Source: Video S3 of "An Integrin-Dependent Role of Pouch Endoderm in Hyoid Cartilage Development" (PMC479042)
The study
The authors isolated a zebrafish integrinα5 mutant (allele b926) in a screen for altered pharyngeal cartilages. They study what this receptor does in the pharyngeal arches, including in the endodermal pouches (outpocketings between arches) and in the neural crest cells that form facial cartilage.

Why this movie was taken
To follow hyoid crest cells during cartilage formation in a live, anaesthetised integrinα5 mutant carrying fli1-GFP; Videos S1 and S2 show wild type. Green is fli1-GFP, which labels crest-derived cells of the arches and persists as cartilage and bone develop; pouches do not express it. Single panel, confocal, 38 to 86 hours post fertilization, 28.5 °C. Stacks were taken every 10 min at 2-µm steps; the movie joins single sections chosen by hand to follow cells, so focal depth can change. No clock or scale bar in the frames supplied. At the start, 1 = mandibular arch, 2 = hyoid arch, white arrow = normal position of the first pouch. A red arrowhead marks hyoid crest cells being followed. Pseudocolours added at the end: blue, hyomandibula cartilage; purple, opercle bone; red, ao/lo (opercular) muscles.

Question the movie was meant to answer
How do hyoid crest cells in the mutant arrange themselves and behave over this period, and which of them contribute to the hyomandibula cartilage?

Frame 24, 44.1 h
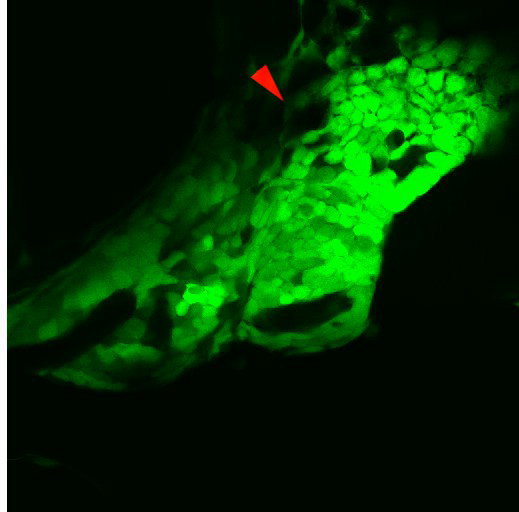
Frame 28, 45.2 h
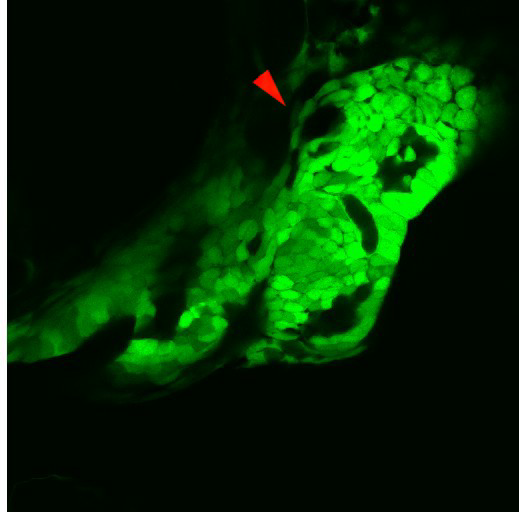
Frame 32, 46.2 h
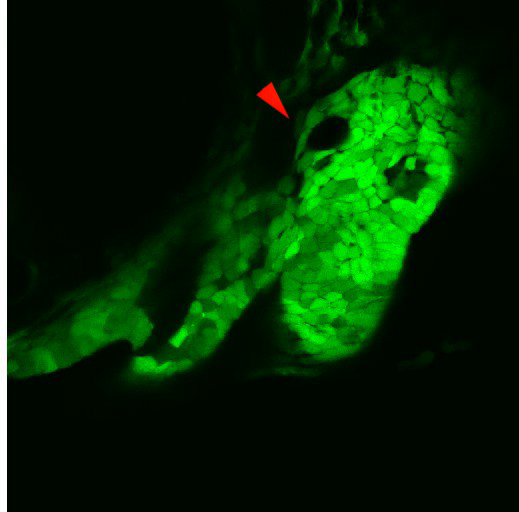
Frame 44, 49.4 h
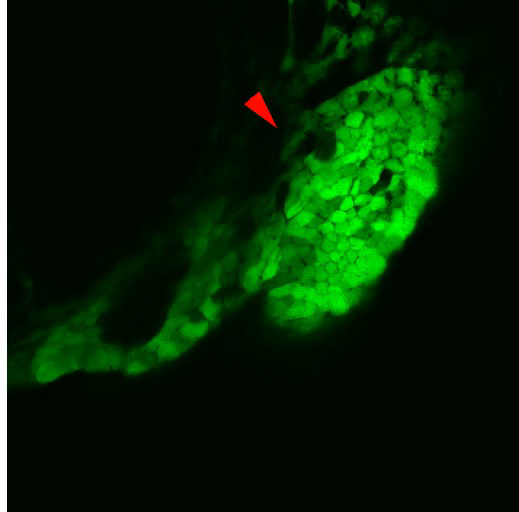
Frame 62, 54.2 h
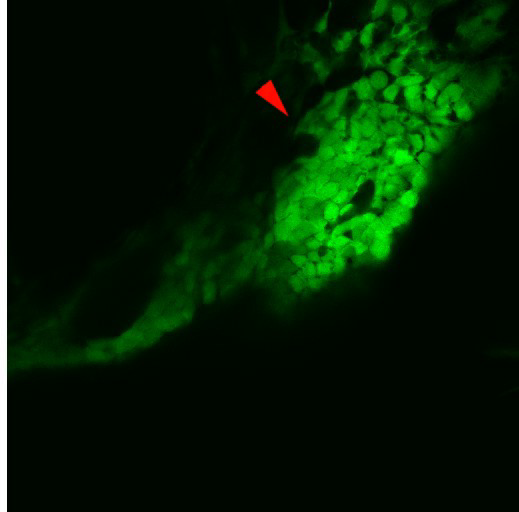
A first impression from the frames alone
The oval unlabelled space behind the tracked cells opens forward into a notch and disappears, as if a future foramen failed to be enclosed. Seen: a smooth oval space is enclosed by tracked crest in front and dorsal crest behind (44 to 47 h). It is partly filled or rimmed at 49 to 53 h. From 54.2 h it lies open at the front as a notch, which is clear at 54.4 and 55.8 h, smaller at 57.1 h and gone by 58.4 h. The final outlined hyomandibula has no hole. Known: the hyomandibula normally encloses a facial nerve foramen. Inference: if the space carries the nerve, the foramen may be lost because the thin crest bridge in front of it breaks or never thickens, rather than because a formed hole closes. The proposed mechanism is that too few pouch-packed cells leave the front rim too thin to hold the nerve inside the plate. A tilted or shallower section could also cut an enclosed space as a notch.

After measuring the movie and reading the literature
A pouch-like gap opens at the arch front
In one filmed zebrafish mutant, a small unlabelled gap ringed by face-forming cells opens forward as the cells in front of it are lost, and it looks more like a leftover of the missing first pouch than a future nerve hole.

What is untested comes first: no nerve, pouch or muscle is labelled here, only one mutant movie exists to look at, and no other depth is supplied. The identity of the gap is therefore inferred.

The gap itself is real. In this integrin alpha5 mutant a dark oval sits at the dorsal front of the hyoid arch behind a thin, dim strip of crest. It is closed in 19 of 19 frames (22-40), stays separated in 11 of 12 frames (41-52) while a grey body fills it, is plainly closed again in 5 of 5 frames (53-57), and is open in 23 of 23 frames after that (58-80). The first reader missed the second closed stage and dated the opening four frames late. No splice falls on the opening. Against a true break, correlation dips slightly across the whole field at that step, and sections were picked by hand, so a change of depth remains possible.

The supplied clock also needs correction. The opening picture is held for 21 frames. Without it the gap opens near 49 h, and Figure 7N' and O' then match the right frames by eye.

The reader proposed a future nerve foramen. The paper offers a better candidate. Figure 6G shows a mutant at 36 hpf with an unstained oval, in the same place and of similar shape, ringed by gsc-expressing crest; its caption says the cells envelop the reduced first pouch. Residual pouch tissue is also shown in Figure 2L and drawn in Figure 8E. I put a pouch remnant at about 65%. Three points count against it: the Figure 7 caption calls the pouch missing in this movie, gsc was disorganised in only 12% of mutants, and the oval lies 57 px from the tip of the pouch arrow. Muscle precursor is next; a nerve passage is about 8%. In the one wild-type animal, the space behind the anterior mass is larger, holds labelled cells and stays closed in 8 of 8 measured frames.

Loss of the front cells is the authors' own account, and Figure 7 shows oval and notch without naming them. Their cartilage preparations lack the hole when the anterior plate is lost, and pax1a mutants show the same link (PMC11919851). What remains new is a frame-level sequence in one animal and a corrected clock. The foramen mechanism is not supported.

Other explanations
Identity rivals (with pouch remnant 65%, sum 100%):
A. Nerve passage or future foramen, about 8%. For: nerve VII passes through the wild-type foramen; mutant plates lack the hole; Figure 2R' draws the nerve in front of pHM. Against: Figure 6G supplies a named alternative at the same place; the wild-type space behind aHM is larger, irregular, holds labelled cells and resembles the mutant's central space instead; nerve unlabelled.
B. Muscle or other mesoderm (ah or do), about 17%. For: smooth unlabelled profile; mesoderm drawn nearby in Figure 8E. Against: no marker; do/ah were reduced in only 3% of the clutch (n=100) against 13.4% with cartilage defects, so this does not argue the muscle is absent here either.
C. Vessel or extracellular gap, about 10%. No bright endothelial lining is seen.
Process rivals:
D. Section change, about 30% as the whole or main cause of the opening. For: hand-chosen 2-micron sections, global correlation dip. Against: no jump, 23 of 23 frames open after.
E. The ovals at 22-40 and 53-57 are different spaces, about 20%. Against: separation persists in 11 of 12 frames between. For: the grey fill interrupts identification.

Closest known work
Nearest: PMC479042 (source, opened). Same oval and notch in Figure 7, same fate of the front cells, and a reduced pouch ringed by crest in Figure 6G. Left as new: only the frame-level sequence (closed, filled, closed, open) in one animal and the clock correction.
PMC11919851 (opened in passages): first-pouch mutants pax1a (and efnb2a, described as phenocopying it) range from a foramen with a one-layer front wall to loss of foramen and anterior part. Same endpoint relation; differs in genes and in having fixed endpoints in the passages read.
PMC4825933 (opened in passages): prrx1a;prrx1b mutants lack the foramen, with ectopic dorsal cartilage; different route.
Iwasaki et al. 2022 (Dev Biol), cited there on hyomandibula and facial nerve: not returned by search, not read.

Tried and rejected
Foramen identity: lowered from 15% to 8% after opening Figure 6. Arrow proximity as support for a pouch: weakened by the 57-px distance. Area at 40% of tissue level: useless in the mutant because the dim rim is below threshold. Splice as the cause: rejected, jump is at frame 63. First opening at frame 62: rejected, 58 is already open. Supplied clock: rejected on held frames and by-eye figure match. Seven searches on foramen, nerve, hyomandibula and stapes found no live description of a failing foramen; titles and abstracts only, so weak evidence of absence.

